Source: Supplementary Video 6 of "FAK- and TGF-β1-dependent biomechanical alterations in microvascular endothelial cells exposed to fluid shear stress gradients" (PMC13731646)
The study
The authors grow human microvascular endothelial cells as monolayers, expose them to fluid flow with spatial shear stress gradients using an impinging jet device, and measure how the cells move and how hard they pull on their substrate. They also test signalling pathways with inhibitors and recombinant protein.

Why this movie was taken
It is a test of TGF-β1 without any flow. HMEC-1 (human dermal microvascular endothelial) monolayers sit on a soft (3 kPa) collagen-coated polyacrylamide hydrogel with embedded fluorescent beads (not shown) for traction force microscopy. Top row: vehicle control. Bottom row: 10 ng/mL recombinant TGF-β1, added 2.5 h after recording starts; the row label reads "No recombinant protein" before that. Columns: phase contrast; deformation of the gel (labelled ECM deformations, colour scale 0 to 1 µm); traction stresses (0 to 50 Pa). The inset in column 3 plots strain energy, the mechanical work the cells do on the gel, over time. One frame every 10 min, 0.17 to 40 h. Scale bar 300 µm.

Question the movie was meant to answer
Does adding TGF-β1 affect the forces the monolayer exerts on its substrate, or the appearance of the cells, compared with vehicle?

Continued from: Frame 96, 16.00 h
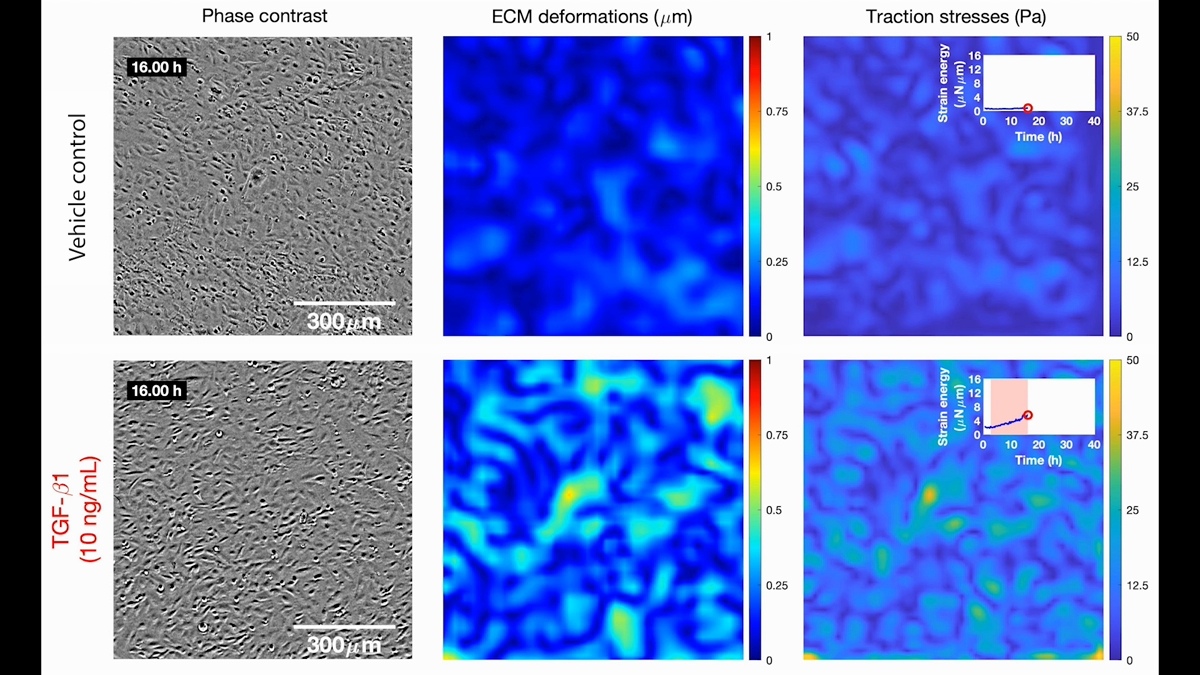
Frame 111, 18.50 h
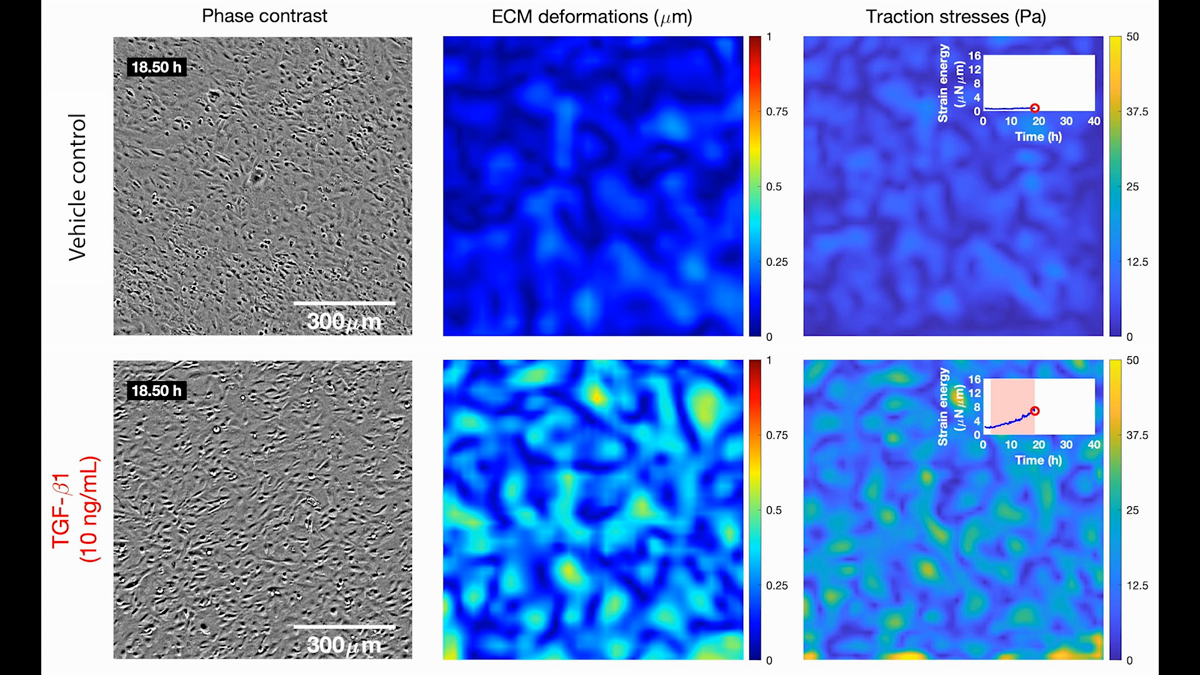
The TGF-β1-treated sheet keeps building tension to a peak near 7.7 µN·µm at 18.2 h, then eases to about 7 by 18.5 h, 16 h after the protein arrived. That is over three times its baseline, and average traction has nearly doubled. The field margin carries about its share of the work, so interior cells account for the gain, pulling at 30 to 40 Pa at scattered sites.

Some treated groups now pull repeatedly in nearly the same place. The group behind the oblique streak eases by 16.5 h, pulls again to about 0.7 µm by 16.8 h, and disperses by 17.7 h. Strong pull returns close by as a narrow streak at 18.2 h, at the moment of peak energy, then relaxes within 20 minutes. Adhesions or actin bundles there may persist while myosin activity rises and falls, though new neighbours taking over could look similar.

Control cells reshuffle weak sites, mostly below 0.3 µm, with energy near 1 µN·µm or below. Treated cells remain confluent and elongated, slightly more slender on average than at the start.

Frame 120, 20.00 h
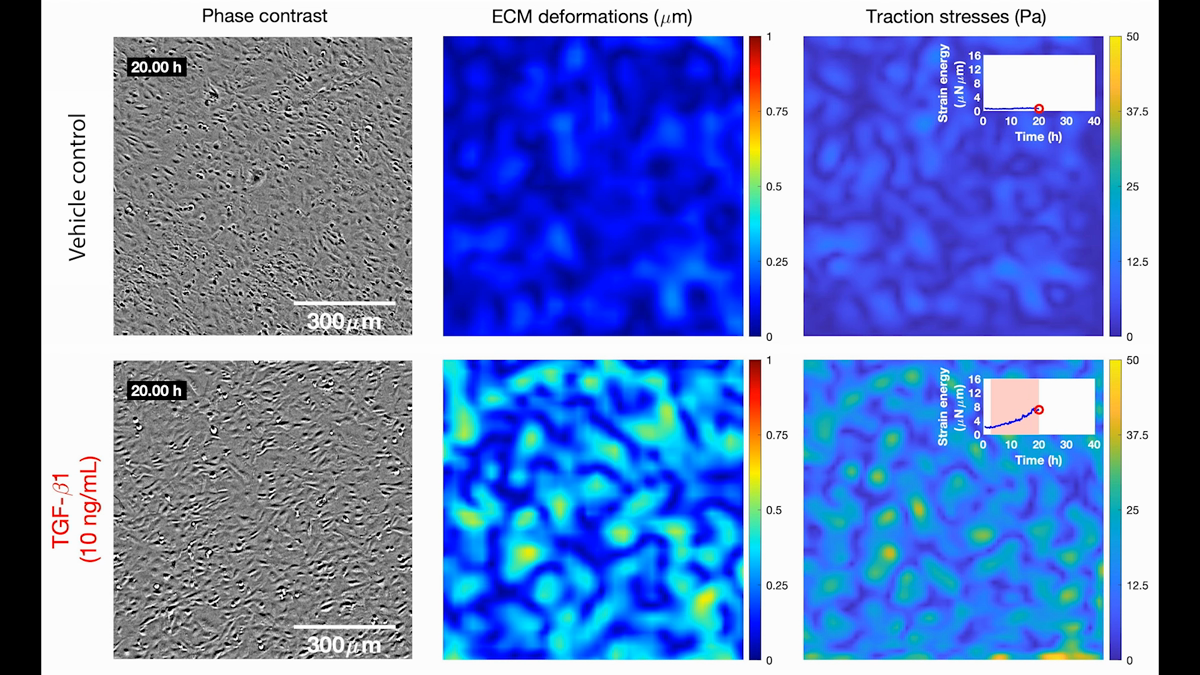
The TGF-β1-treated sheet now roughly holds its raised tension while passing the strongest pulling from group to group. Some 17.5 h after the protein arrived, strain energy is about 7 to 7.5 µN·µm, barely above its 18.5 h level. A pause this short could be ordinary fluctuation, so it does not show that the response has saturated.

Near the centre, treated cells form a narrow chain of strong traction, close to 40 Pa, between 18.8 and 19.2 h. It spans several cell lengths and weakens by 19.5 h, while compact sites elsewhere reach about 0.6 to 0.65 µm. Aligned neighbours probably contract together briefly, then release as myosin activity or adhesions change. The steady total suggests that high contractility belongs to the population, not to fixed groups.

Control cells keep one weak, elongated pulling site for the whole interval, but most others fade below about 0.2 µm, with energy still below 1 µN·µm. Treated cells remain confluent and elongated.

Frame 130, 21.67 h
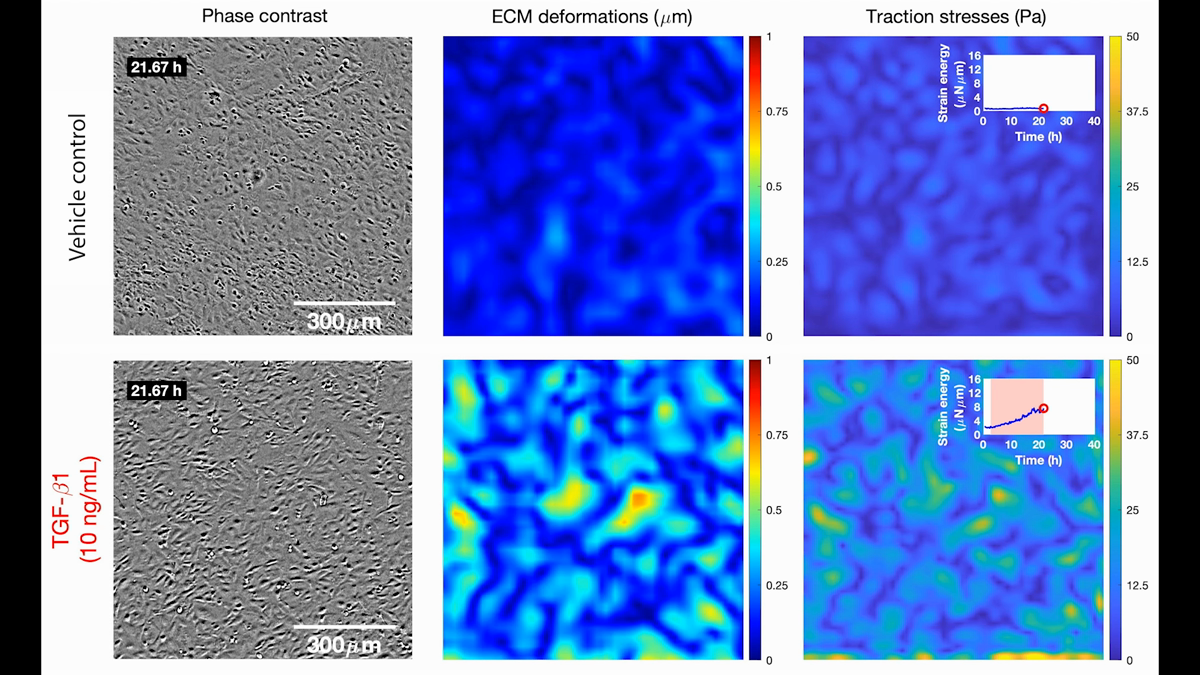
The TGF-β1-treated sheet lets its pull slacken and then rebuilds it. The sharp sites of 20 h soften within about 20 minutes, and energy falls with them from just above 7 to about 6.3 µN·µm. Many cells must relax together, because traction drops across the interior. Energy then recovers to about 7.7 µN·µm by 21.7 h, 19 h after the protein arrived, so the raised level is actively restored.

The recovery comes largely after 21 h, as two neighbouring central groups strengthen; by 21.7 h they displace the gel by roughly 0.65 and 0.75 µm. The stronger one lies over traction near 40 Pa, suggesting intense local actomyosin pull. The other sits over broader, weaker traction, so several cells probably pull the same way there. This short stretch cannot tell a plateau from a pause.

Control cells maintain one elongated site near 0.3 µm for over an hour, yet their energy stays below 1 µN·µm, so a lasting site need not be a strong one. Treated cells now shift their pulling pattern more slowly than before treatment, and cells in both sheets move at roughly half their early speed, so slower crawling probably helps sites last. Treated cells remain confluent, with bodies roughly 15% more slender than at the start.

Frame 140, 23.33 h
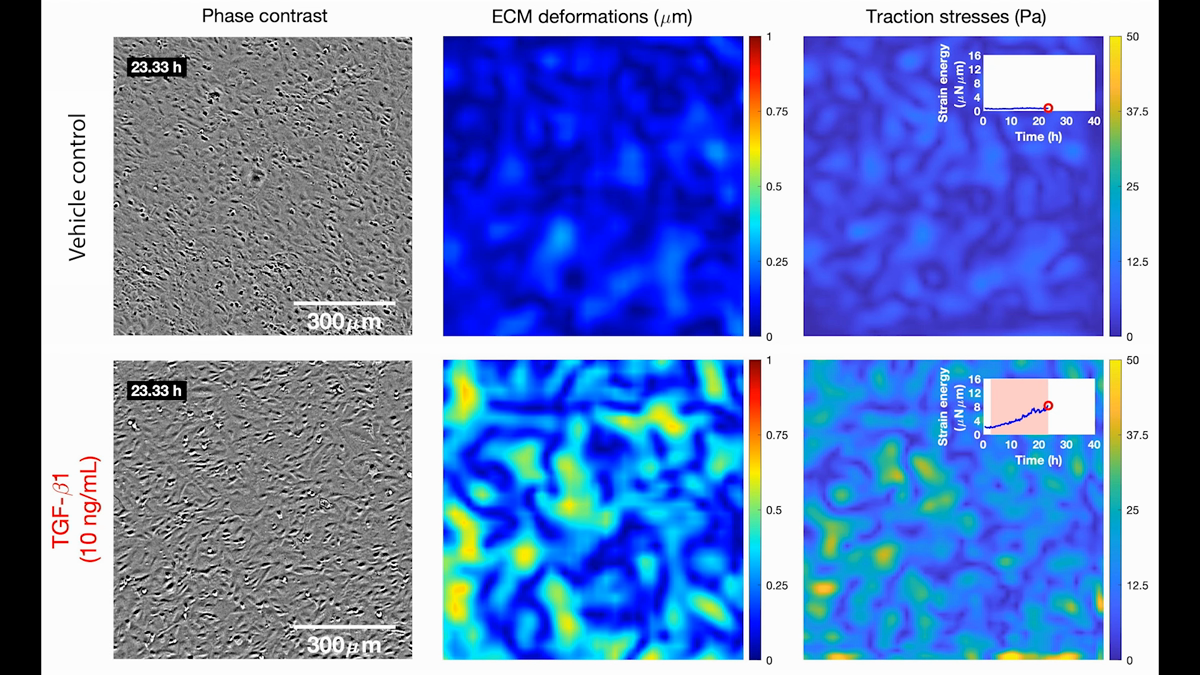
The TGF-β1-treated sheet edges past its recent plateau, reaching about 8 to 8.5 µN·µm nearly 21 h after the protein arrived, roughly four times its baseline. The slowdown since 18.5 h therefore looks more like a slower climb than saturation, though the gain is small.

Treated cells again spread the load. The strongest central group relaxes between about 22.0 and 22.5 h, while its neighbour is reshaped into an elongated zone that is still pulling at 23.3 h. By then many groups displace the gel by 0.6 to 0.7 µm, including a newly linked band several cells long. Adjacent cells probably join or leave these groups as their adhesions and myosin activity change, so the pull shifts shape without the sheet losing tension for long.

Control cells keep their elongated site near 0.3 µm and add a second lasting one, yet their energy stays near 1 µN·µm or below. Lasting sites therefore form with or without TGF-β1, but only treated cells combine them with strong pull. Treated cells remain confluent and elongated.

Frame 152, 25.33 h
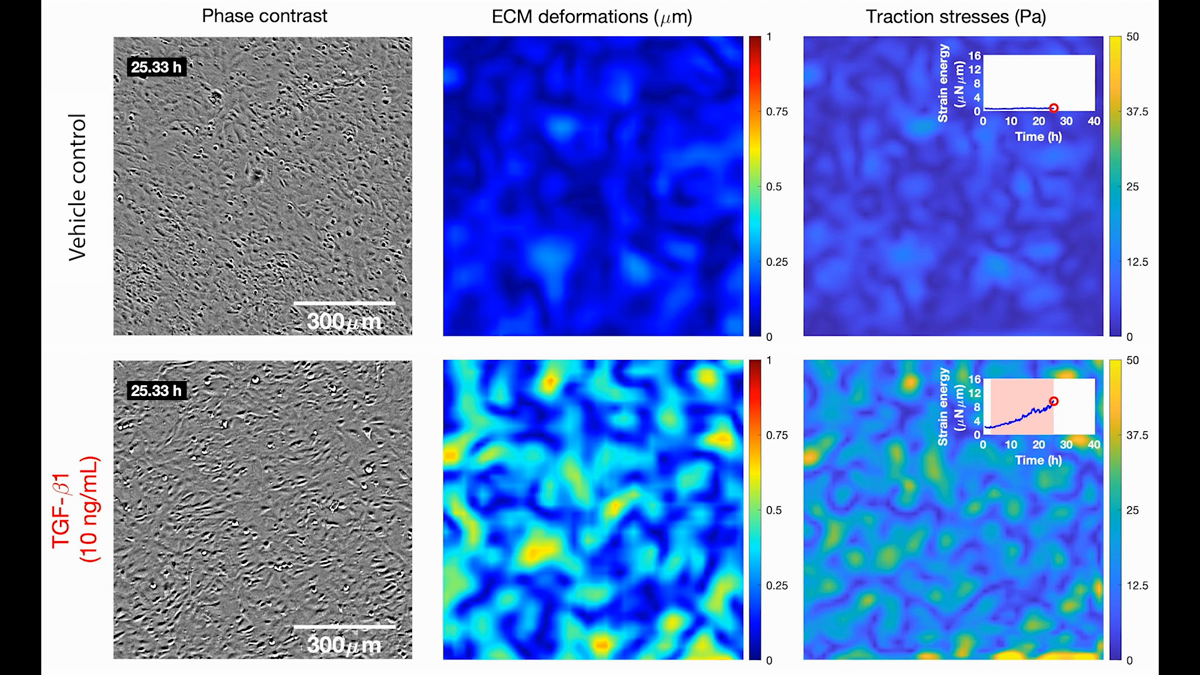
The TGF-β1-treated sheet is climbing again, reaching about 9.5 µN·µm nearly 23 h after the protein arrived. That is about 4.4 times its baseline, or somewhat more than double the average traction, so the slowdown around 20 h was not saturation. Intense traction appears along one field margin, but the margin carries little more than its share of the work; the interior has strengthened too, with traction above 20 Pa over more than a quarter of it.

Treated cells still turn over their strongest sites: the linked band seen at 23.3 h breaks up within about 20 minutes. One interior region pulls strongly at 23.7, 24.7 and 25.3 h but eases between, suggesting pulses of myosin activity on partly retained adhesions, though different neighbours could be taking turns.

Control cells keep one site for the whole interval, reshaping it without strengthening it, and their energy stays below 1 µN·µm. Treated cells remain confluent; their bodies are more slender than at the start, while the sheet-wide alignment is the one they began with and has not increased.

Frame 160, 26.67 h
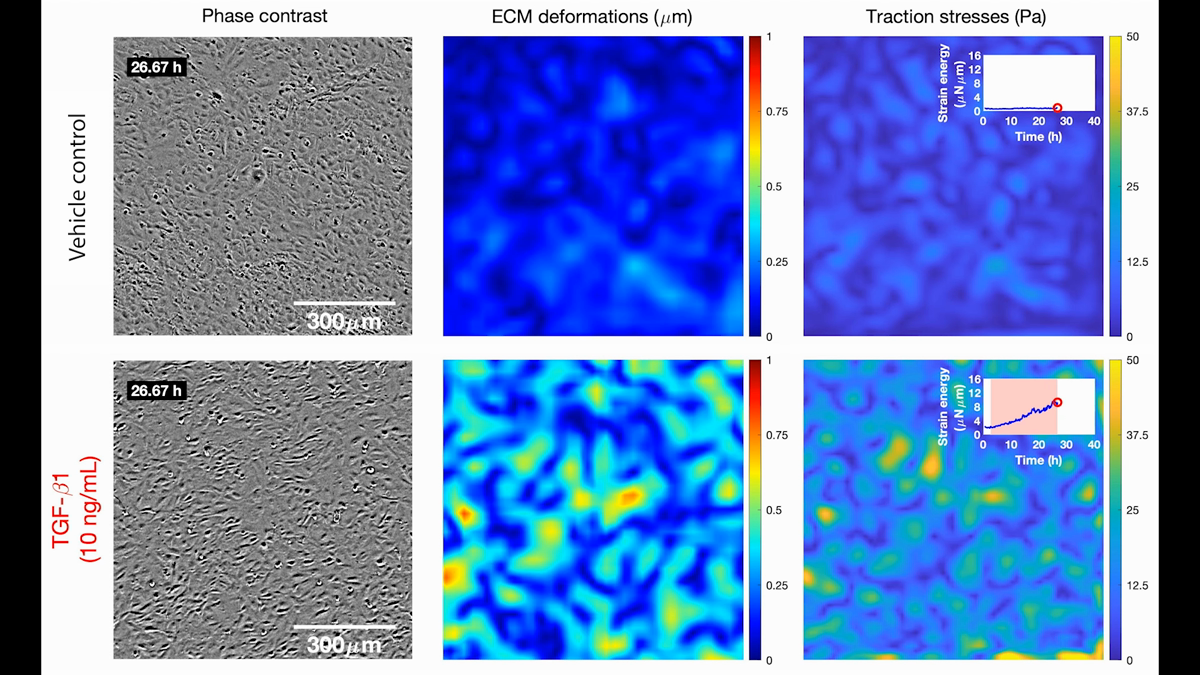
The TGF-β1-treated sheet keeps its high contractile output while passing the strongest pull between groups. Strain energy dips to about 8.5 µN·µm near 26.3 h and is back at about 9.4 by 26.7 h, 24 h after the protein arrived, too brief a levelling to call saturation.

One central group of treated cells strengthens along an oblique streak, displacing the gel by nearly 0.8 µm around 26.2 h and still well above 0.7 µm at 26.7 h. Its actomyosin and adhesions probably stay engaged for over an hour, while a group near the sheet's margin peaks near 26.0 h and then relaxes. Two nearby interior sites reach about 40 Pa but displace the gel less, perhaps because closely spaced cells pull in different directions and partly cancel each other.

Control cells tighten one lasting site to about 0.35 µm as another fades, with energy near 1 µN·µm. Their shared orientation, regained around 20 to 25 h, now weakens, so the control is becoming less streamed while the treated sheet keeps its alignment and its slender cell bodies. Both sheets remain confluent.

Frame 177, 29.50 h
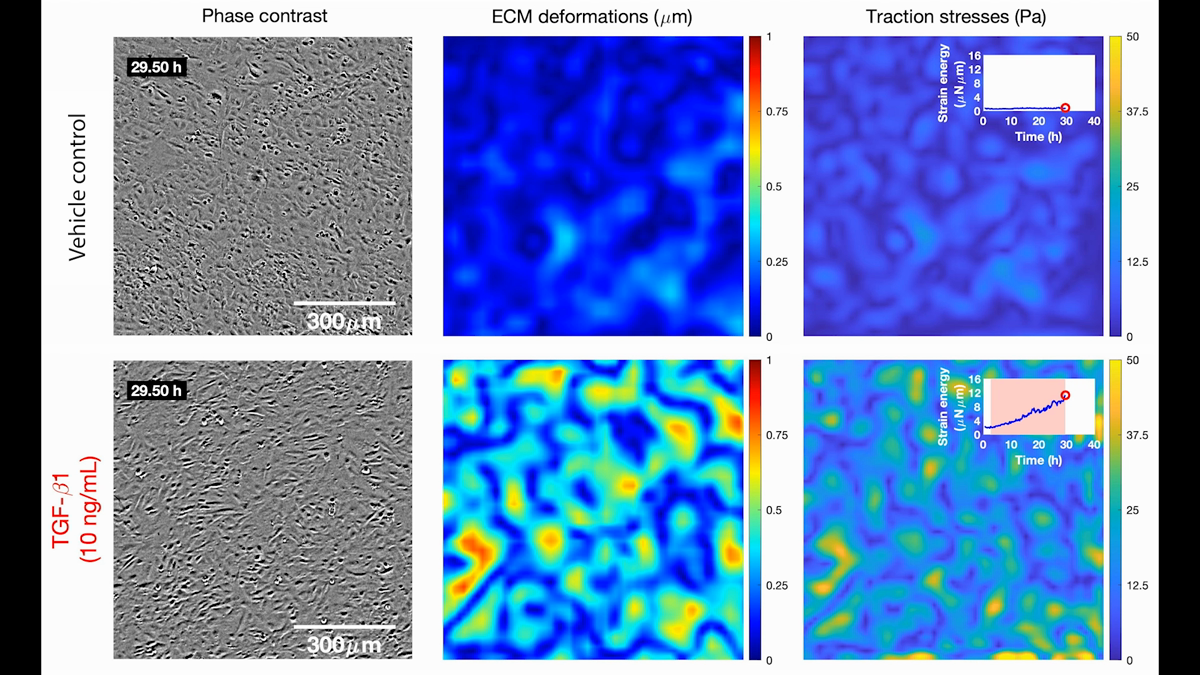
The TGF-β1-treated sheet is climbing again, reaching about 11.3 µN·µm 27 h after the protein arrived. That is just over five times its baseline, or more than double the average traction, so the levelling at 26.7 h was a pause. Most of the gain comes in the last hour, as several groups strengthen together, and nearly all of it lies in the interior.

The central streak disperses within about an hour, but a group near one margin pulls through most of the interval. It peaks above 0.8 µm at 27.2 h, eases to about 0.65 by 28 h, tightens again to nearly 0.9 by 28.8 h and spreads into a bent zone over traction above 40 Pa by 29.5 h. Adhesions there probably persist while myosin activity fluctuates, and the bend may mark where two differently aligned groups of cells meet. Elsewhere strong groups come and go: one near a corner fades by 28 h before a longer streak forms about 100 µm away.

Control cells also hold one site for over two hours, yet it reaches only about 0.35 to 0.4 µm and energy stays near 1 µN·µm. Long-lived pulling therefore does not require TGF-β1, whereas strong pulling appears only with it. Treated cells remain confluent, slender and aligned, without a clear further change.

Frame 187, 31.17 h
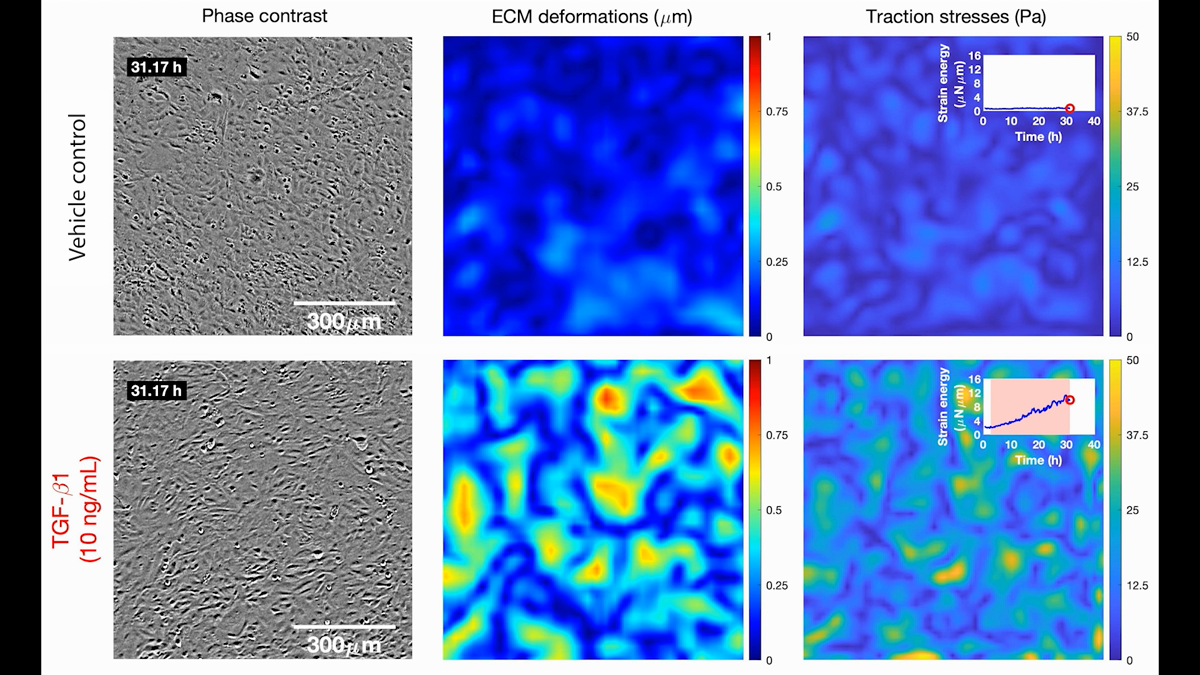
The TGF-β1-treated sheet eases slightly, from about 11.4 to roughly 10 µN·µm, nearly 29 h after the protein arrived. The dip is no larger than earlier pauses and does not show that contractility has begun to decline. The intense traction along the field margin at 29.5 h has mostly faded, but most of the fall comes from the interior, as many scattered sites relax.

Meanwhile treated cells gather their pull into fewer, broader groups. The bent zone breaks up within about half an hour, while one group compacts and strengthens until it displaces the gel by about 0.85 µm, then holds for roughly half an hour. A second nearby reaches a similar level around 30.8 h, and a central group peaks near 30.7 h and relaxes. Neighbouring cells probably align their actomyosin pull in these groups, adding displacement without raising total work.

Control cells weaken their lasting site, which peaks near 0.4 µm at 30.0 h and fades to about 0.3 µm, with energy near 1 µN·µm or below. Treated cells remain confluent and slender.

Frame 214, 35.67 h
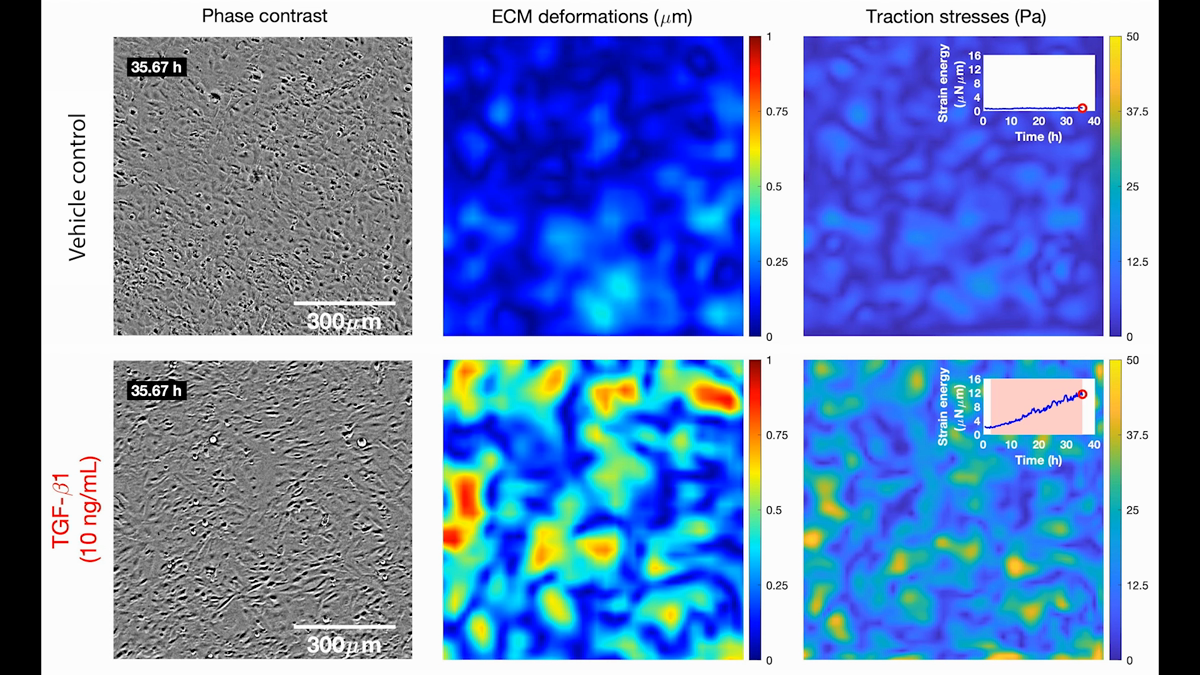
The TGF-β1-treated sheet recovers from its dip and climbs to about 11.5 to 12 µN·µm, with brief peaks near 12.5, 33 h after the protein arrived. That is more than five times its baseline, or over twice the average traction, so contractility was not declining at 31.2 h.

Treated cells now hold some strong sites for hours. One group near a corner of the field displaces the gel by roughly 0.7 to nearly 1 µm throughout, easing near 32.7 h and then recovering. Another at one margin builds from 33.5 h and still reaches nearly 0.9 µm. Reinforced adhesions and actin bundles probably persist there while myosin activity fluctuates. Other groups still strengthen and relax, so turnover continues.

Control cells also sustain a cluster of sites for about three hours, peaking near 0.45 µm at 34.2 h, with energy near 1 µN·µm. Cells in both sheets now move at roughly a third of their early speed, so longer-lived pulling probably reflects crowding and culture age as well as TGF-β1, while its strength goes with TGF-β1. The two sheets also diverge in form: control cells continue to lose their elongation and common orientation, whereas treated cells stay slender and streamed. Both remain confluent.

